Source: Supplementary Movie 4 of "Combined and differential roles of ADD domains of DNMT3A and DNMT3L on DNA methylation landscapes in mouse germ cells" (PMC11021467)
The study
DNMT3A and its catalytically inactive partner DNMT3L work together to deposit DNA methylation in germ cells. Both have an ADD domain that binds histone H3 tails unmethylated at lysine 4. The authors made mice with amino acid substitutions that disable this domain in DNMT3A, in DNMT3L or in both, and studied their oocytes, sperm and fertility.

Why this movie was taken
It is part of the basic description of the sperm, in a set of four movies: wild type, DNMT3L-ADD mutant, DNMT3A-ADD mutant and, here, the double homozygous mutant (Dnmt3a ADD/ADD, Dnmt3L ADD/ADD). It shows spermatozoa obtained from the epididymis of adult males. It is a single panel that appears to be plain transmitted light, with no fluorescent marker mentioned. The frames carry no labels, clock or scale bar; the frame interval, real duration, magnification and exact preparation of the filmed sample are not stated. The paper does not identify the other objects or dark patches in the field.

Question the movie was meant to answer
What is the motility of spermatozoa of this genotype, for comparison with the other three genotypes?

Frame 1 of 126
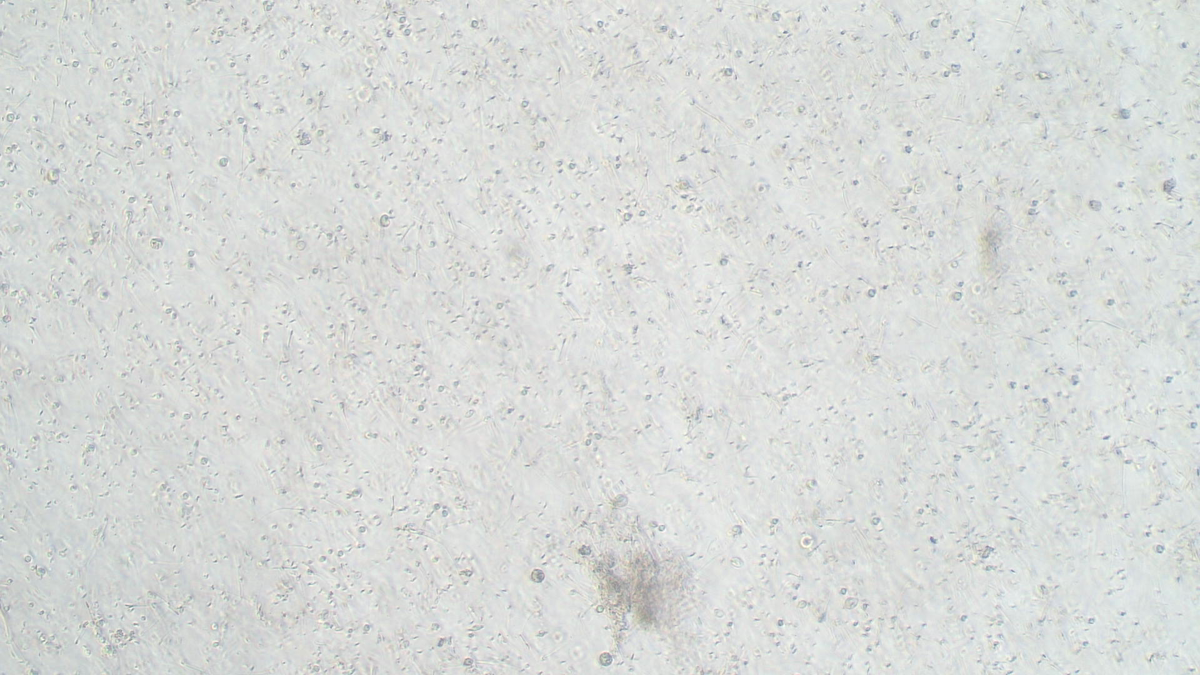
Mouse spermatozoa that have left the testis and been stored in the epididymis make up this population, and the test is whether their flagella can drive them. In a normal sperm, dynein motors slide the axoneme's microtubules to bend the tail, using ATP from midpiece mitochondria and from glycolysis along the principal piece. Sperm are essentially silent in transcription, so an ADD-domain defect would have to act earlier, when DNMT3A and DNMT3L methylate the genome of fetal prospermatogonia. In other work, loss of DNMT3L derepresses retrotransposons and halts male germ cells in meiosis.

Here the double mutant has clearly made sperm: the field holds many small, dark, elongated heads, some with a thin, fairly straight tail, so at least some germ cells completed meiosis and elongation. Without the wild-type movie beside it, this density says nothing about relative output. Scattered among them are larger round bodies, possibly shed immature germ cells, epididymal or blood cells, or released cytoplasmic droplets. The dense mass with fibres fraying from its edge is probably agglutinated sperm or tissue debris. Heads point in many directions. A still cannot separate beating from immotile cells; faint, blurred tails could be moving or simply out of focus.

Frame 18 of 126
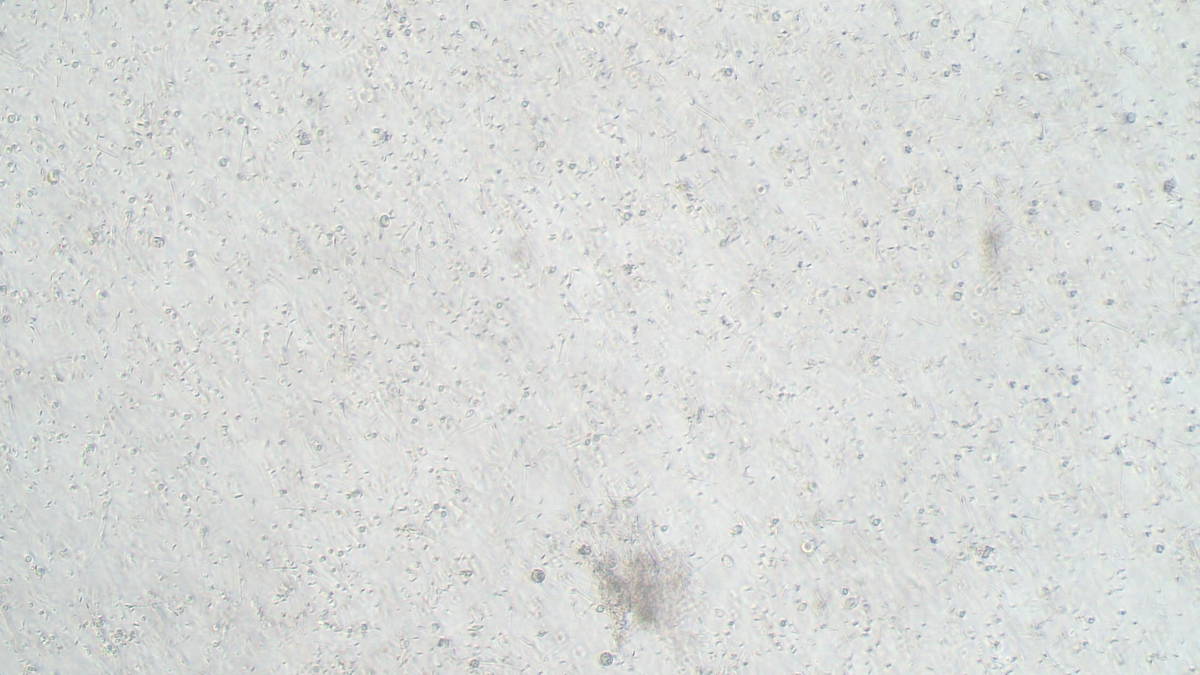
Most sperm in this double-mutant sample lie still, while a small minority swim. More than nine in ten of the in-focus dark profiles, mostly heads with some round bodies, keep their place and look over this interval. Between them a few dozen blurred heads and tails advance along smooth paths in many directions, so their axonemes are probably turning ATP into coordinated bends. Bulk flow or stage drift would not send neighbours different ways. The still cells may be dead, stuck to the surface or simply not activated.

Loose bodies move too. A round body above the mass, with a short stalk on one side, shifts about two of its own diameters while its neighbours stay put; an attached sperm is probably towing it. At the mass's edge, a pale disc turns into a darker, narrow oval and shows a mottled, paler face again by the end, as a flattened cell would when tipped and turned back. A rod-shaped profile, probably a sperm, has by then come up against it. Dynein-driven bending thus survives loss of both ADD functions in some cells, but this does not show that it is normal.

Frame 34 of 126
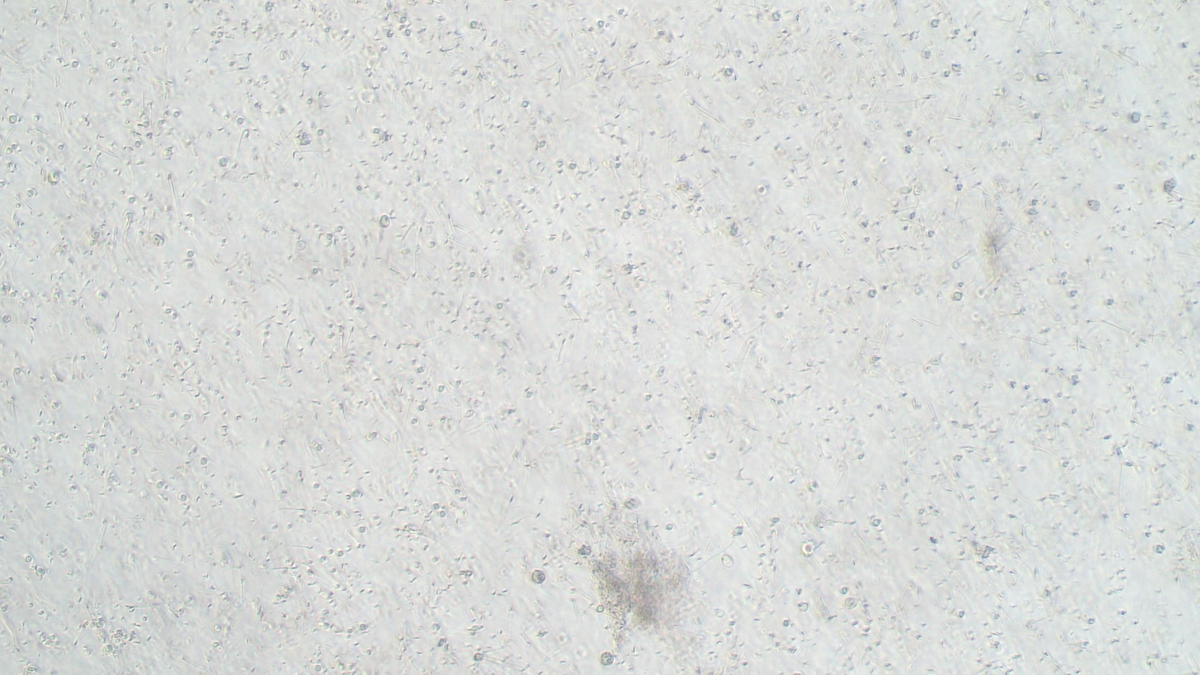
Motile and immotile sperm coexist in this double-mutant sample, and their overall activity neither rises nor collapses over this interval. The immotile cells are the large majority: well over nine in ten in-focus heads and round bodies hold their places. The movement comes from the few heads and tails that swim on between them, whose axonemes probably still have the ATP to drive dynein. In the open area above the mass, one thin, straight tail keeps its position and shape throughout, an example of the still majority. That sperm may be dead, stuck or quiescent.

At the mass's upper edge, the flattened body flips between a pale, face-on disc and a dark oval without leaving. The rod-shaped sperm that touches it at the start is gone by the end, so cells striking it may supply some of the turning, though a weak current could also do so. The stalked round body travels on by about another two diameters among stationary neighbours, again as if an attached sperm were towing it.

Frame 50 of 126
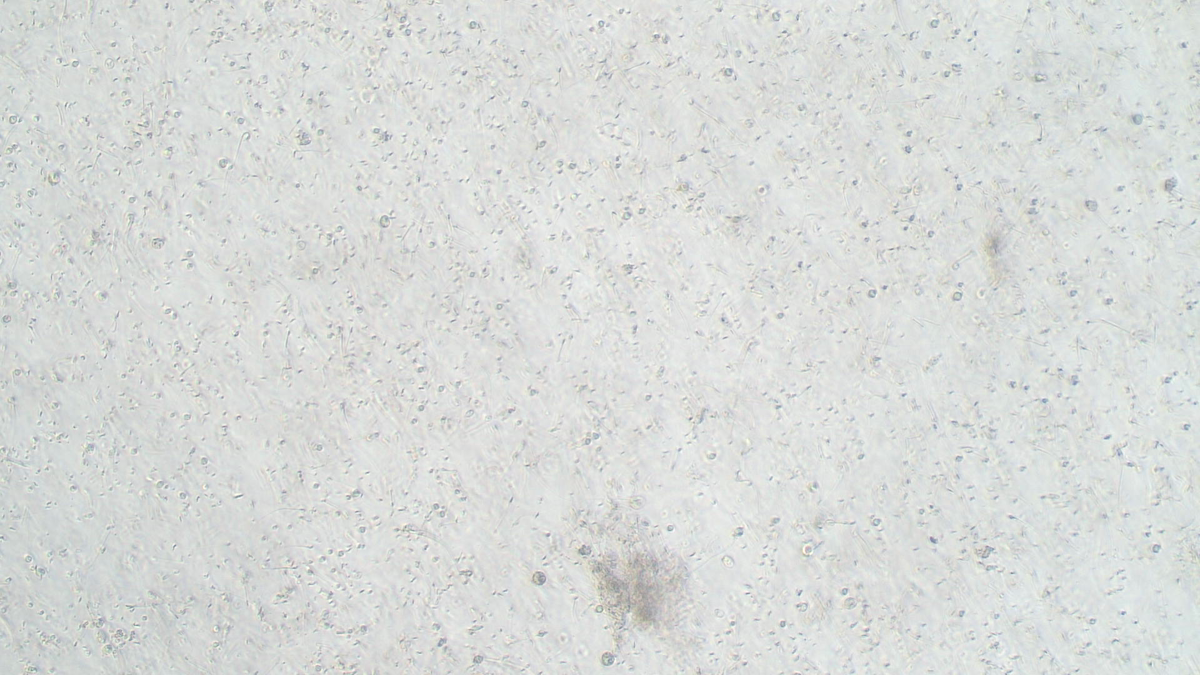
The sperm stay as active as before: a few swim while about 95% of in-focus heads and round cells do not move. In the smaller tuft, on the opposite side of the field from the open area, the fine fibres change outline gradually, from a loose fan to a more compact star, as the dark core creeps by about a third of a head length. Stationary round cells nearby rule out stage drift. The tuft is probably a cluster of sperm stuck together or caught on debris, slowly turning or carried by a weak local current. Its fibres show no quick flicker beyond that of the large mass, so I cannot call them beating flagella; attached tails, if that is what they are, may be largely inert.

The body at the large mass's upper edge turns from dark to a pale, face-on disc early in the interval and then keeps that face, edging slightly outward. Force reaches it weakly here, whether from passing sperm or from slow flow.

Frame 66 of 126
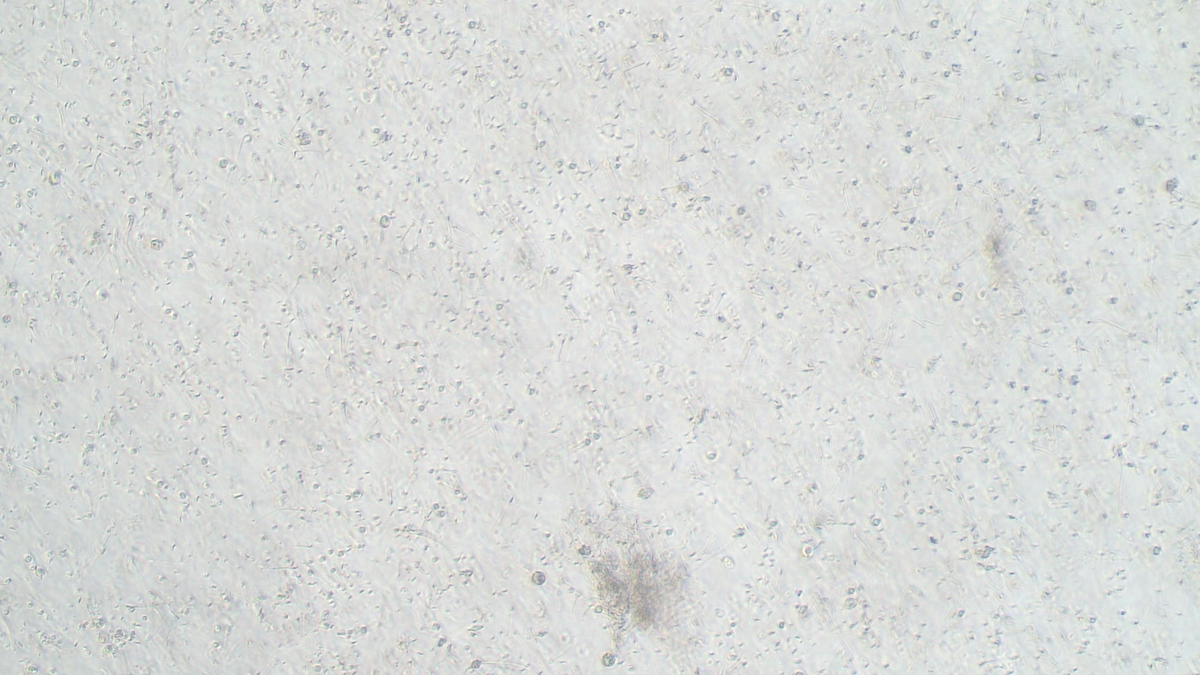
A progressively swimming sperm can now be followed by eye. Its curved tail comes into focus in the open area above the mass and advances toward the straight-tailed sperm by roughly seven head lengths. A directed path like this needs a beat that is coordinated along the flagellum, more than a twitch. The straight-tailed sperm keeps its place and pose meanwhile, as do about 95% of in-focus heads and round cells, so motile cells remain the exception. Overall activity does not decline.

The body at the large mass's upper edge turns from a faint disc to a dark, narrow oval and then to a broad disc, and moves nearly its own length away from the mass. Its near neighbours stay put. Nudging by flagella or a small local current could do this. Mouse flagella typically beat several times a second, but with an unknown frame interval neither beat frequency nor speed in real units can be given here.

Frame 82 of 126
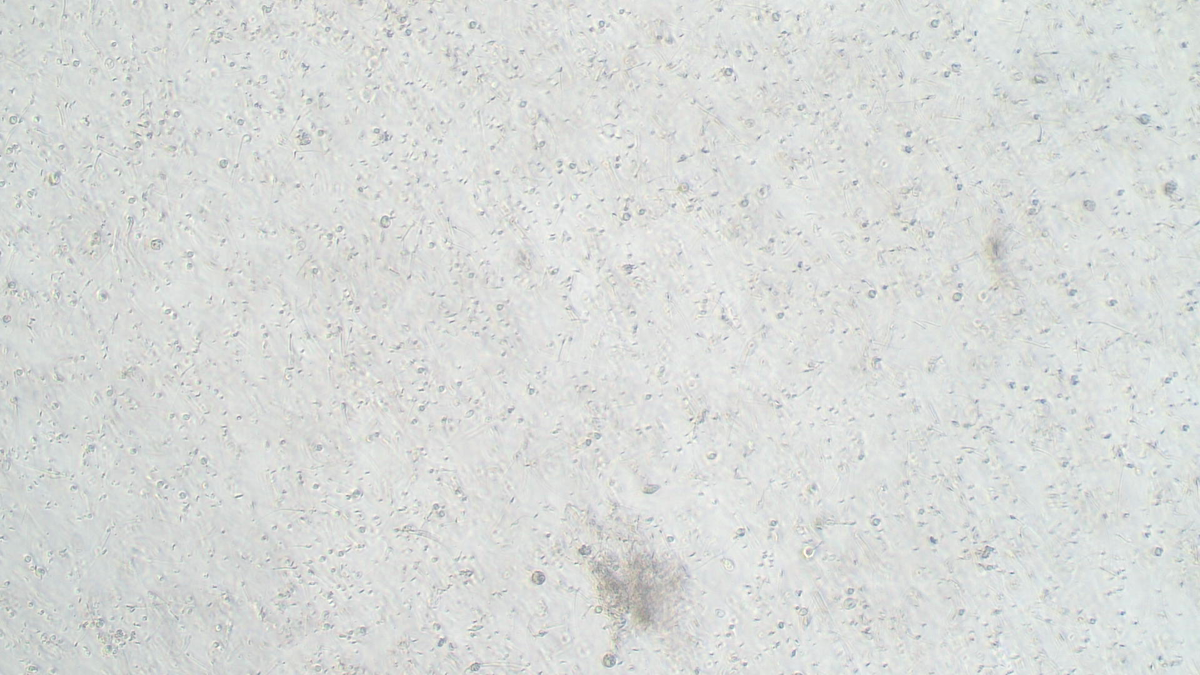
The swimming sperm keeps going: it crosses the open area on a smooth, gently curved course toward the straight-tailed cell, which still has not moved. Sustained progress means its axoneme keeps a steady supply of ATP. The straight-tailed sperm's long stillness makes a brief pause less likely than a dead or stuck cell, and about 94% of in-focus heads and round cells behave as it does. The population's activity shows neither gain nor collapse.

The body near the large mass's upper edge turns again, from a broad, pale disc to a narrower outline and finally a compact, dark oval, with only a small shift outward. A loose, flattened cell or fragment tilted by uneven flagellar pushes would look like this, and a weak local current remains possible. Some double-mutant sperm therefore swim progressively, but they are few in this sample, and whether that differs from wild type is a separate question.

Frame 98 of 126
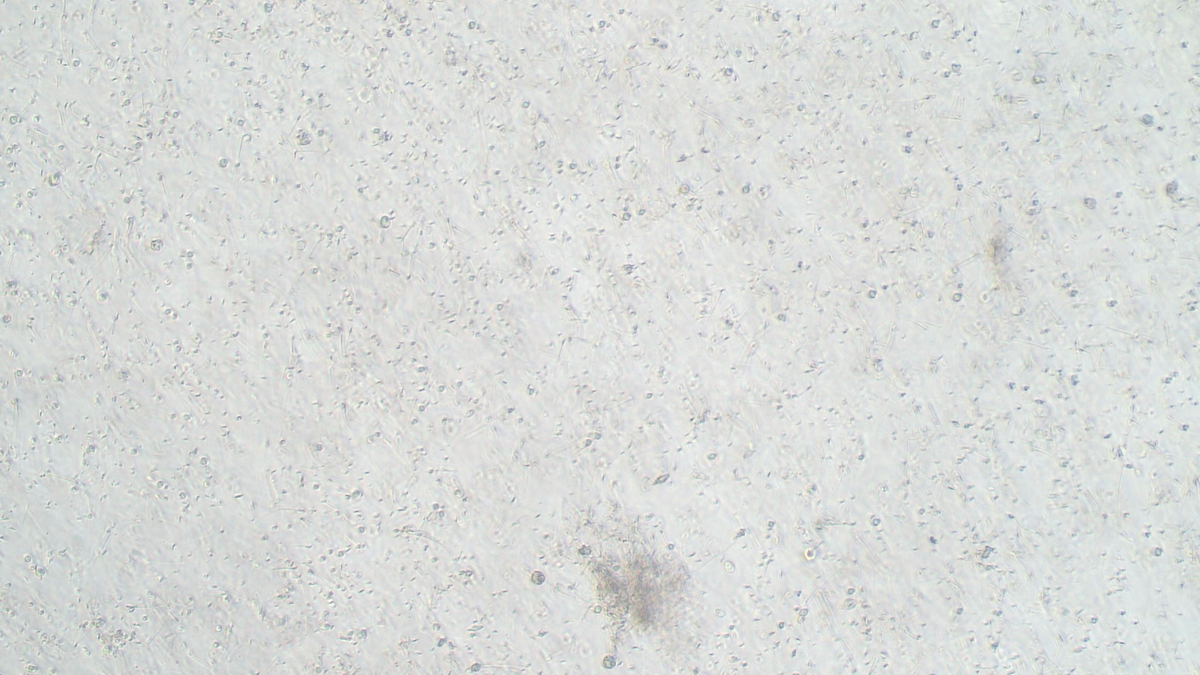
The contrast between working and inert sperm is now side by side: the swimmer reaches the straight-tailed sperm, which does not respond. On the opposite side of the field from the smaller tuft, a round body that carries a rod, probably a sperm, travels past a loose clump moving the other way, close beside it. Opposite motion at the same place and time cannot come from one stream of fluid, so sperm attached to these loads are probably hauling them. Around them about 94% of in-focus heads and round cells stay still, and overall activity is unchanged.

The body above the large mass turns from a dark oval to a pale, face-on disc, then to a narrow spindle slanting the opposite way, and keeps that edge-on pose through the last third. It also shifts about one body length away from the mass, so it is loose and not tethered. Uneven pushes from flagella would tumble it like this, though a weak local current could add to the drift.

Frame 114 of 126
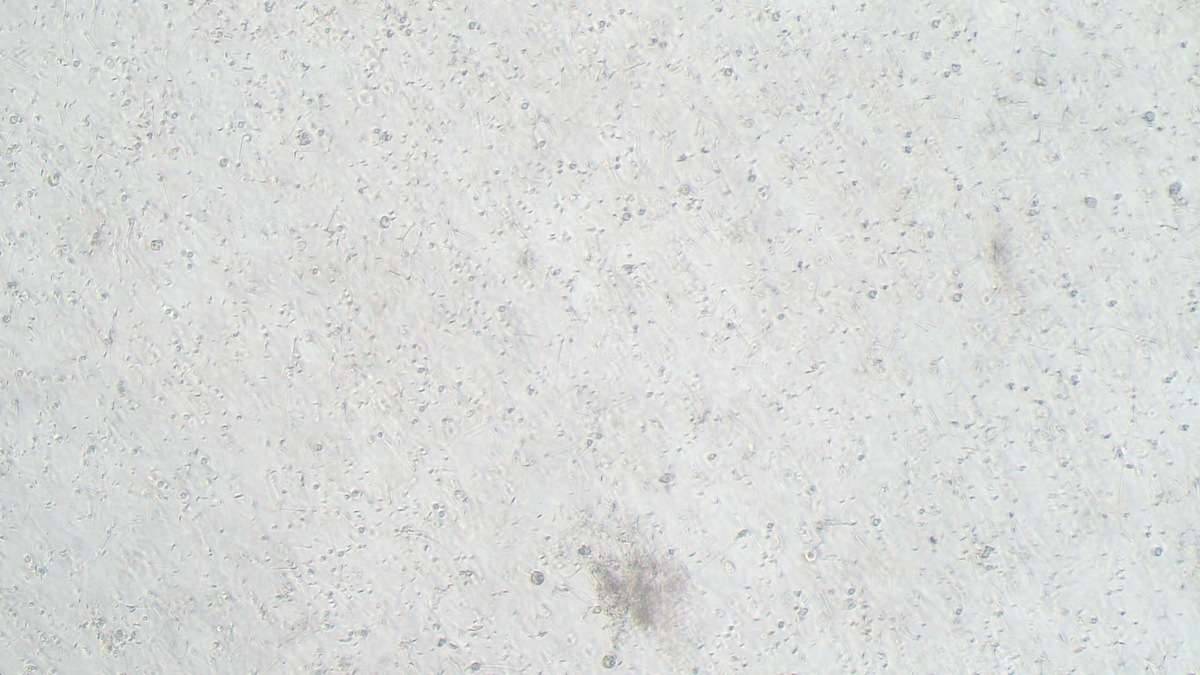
The swimming sperm passes right over the straight-tailed cell and moves on beyond it, while the other stays exactly where it was. Physical contact or close passage did not rouse or free the still cell, which fits a dead or firmly stuck sperm. The swimmer's head and tail can be followed back across the open area through earlier intervals, so this is progressive swimming by a single cell. Elsewhere a few others keep their courses in various directions and about 95% of in-focus heads and round cells stay still, with no change in the overall level of activity.

The loose body above the large mass turns from a slanting spindle to a more compact outline, fades briefly to a pale face and darkens again, with little net travel in this interval. That fits irregular flagellar pushes, or a weak local current. The double mutant evidently makes some sperm with a working axoneme, among many that are inert in this sample.

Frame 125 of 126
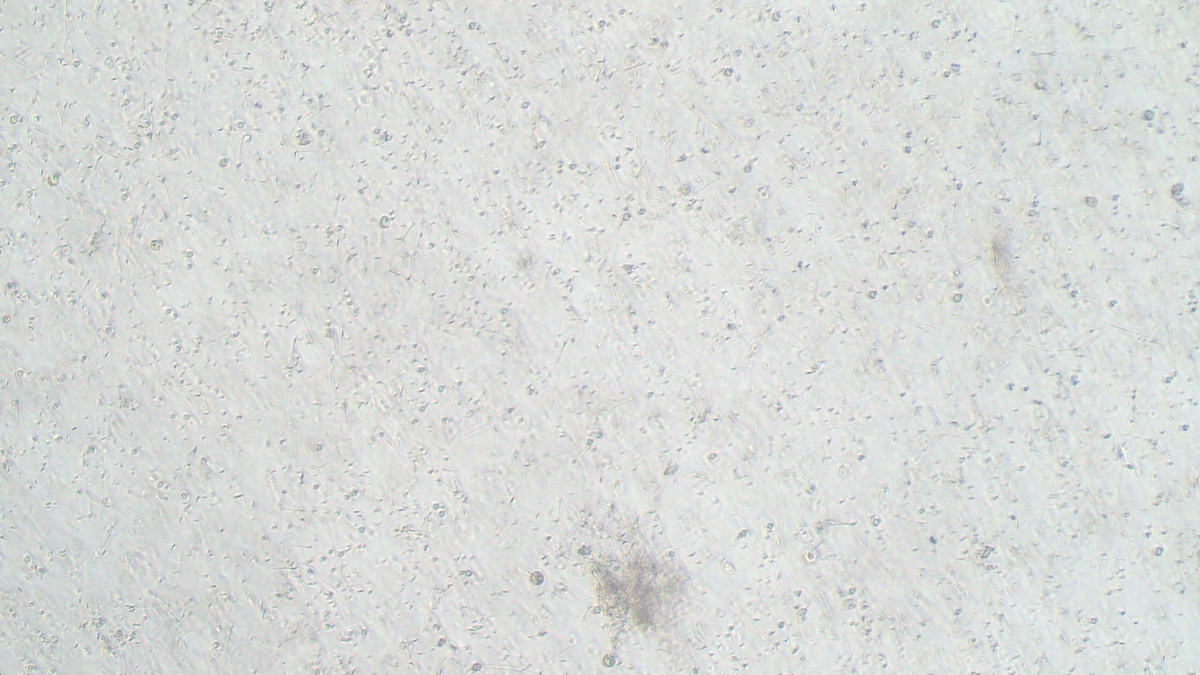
The double-mutant sperm end the movie as they began: a small minority swim and most lie still. The loose body above the large mass turns from a dark oval to a pale, face-on view and back to a dark, slanted profile, and moves on by about half its length. Over the whole movie it has tumbled repeatedly and travelled about four of its own lengths away from the mass, past round cells that hold still. Pushes from beating tails probably contribute, and slow local flow may too. The straight-tailed sperm keeps its pose to the end, so it is probably dead or stuck.

Taken together, losing both ADD functions has not prevented sperm formation or abolished progressive swimming, so the axoneme and its ATP supply work in at least some cells. The still majority could reflect the mutation, but also sperm death, sticking, incomplete epididymal maturation or the preparation. Motility alone would not establish normal methylation or fertility.

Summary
Mouse sperm move when dynein slides the microtubules of the tail's axoneme, using ATP from midpiece mitochondria and from glycolysis. These epididymal sperm come from double ADD mutants, and any methylation defect would have arisen earlier, in their precursors. Loss of the whole DNMT3L protein makes male meiosis fail (PMC2212652); here the field is rich in elongated heads and thin tails from frame 1, so some germ cells completed meiosis and elongation.

Two populations then show themselves. Most heads and round cells do not move: about 95% of in-focus dark profiles keep their place over each interval, and about 80% stay within a head length for the whole movie. Among them a few dozen sperm swim at any time along smooth, often curved paths in all directions. One swims through the open area above the mass, reaches a straight-tailed, motionless sperm and passes over it (about frames 56–116) without moving it. Activity neither rises nor falls. Some loose bodies travel as well, including a stalked round body and a flattened body that tumbles about four of its lengths away from the large mass.

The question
Some double-mutant sperm swim progressively, but they are a small minority in this sample. About 70 directed paths longer than seven head lengths can be traced among about 2,000 in-focus dark profiles. That suggests a few percent, a rough figure because out-of-focus swimmers are missed, a swimmer may be counted twice and the profiles include round cells. The fastest covers about 50 head lengths in the movie; the frame interval and scale are unknown, so speed and beat frequency cannot be given.

The companion movies differ sharply. Over five frames, 96% of followed profiles here stay in place, against 16% in wild type, 11% in the DNMT3L-ADD mutant and 9% in the DNMT3A-ADD mutant, where cells move all through the field. Taken at face value, the double-mutant sample is much less motile than the other three. The comparison is weak, however: there is one movie per genotype, the wild-type field is denser and the companion fields are less sharply focused, and this field is focused on a layer of still, probably settled cells. Time since collection, temperature and epididymal region are not stated. Region matters because sperm from the caput cannot move, whereas those from the cauda can (PMC8549708). I would not assign the difference to the genotype without counts from several males.

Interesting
First, nearly everything lies still while a few cells swim normally enough to hold a course. A true motility defect, death after collection, sticking to glass or immature sperm would all look like this. A viability dye, non-stick chambers and computer-assisted counts of cauda sperm from all four genotypes would separate them. I am confident of the mixture and unsure of its cause.

Second, sperm seem to haul loads. A round body with a rod attached crosses part of the field and passes a clump travelling the opposite way close beside it (around frame 90), which one current could not do. Fast imaging at higher magnification would show whether the rod is an attached, beating sperm. The round bodies could be shed germ cells, epididymal or blood cells, or cytoplasmic droplets; germ-cell and leukocyte markers with counts in all genotypes would tell. I am fairly sure of the opposite motion and moderately sure that sperm cause it.

Third, the smaller tuft creeps about two head lengths and changes outline slowly, without a quick flicker. It may be stuck, mostly inert sperm drifting in weak local flow. I hold this with low confidence; tracer beads and a viability dye would test it.

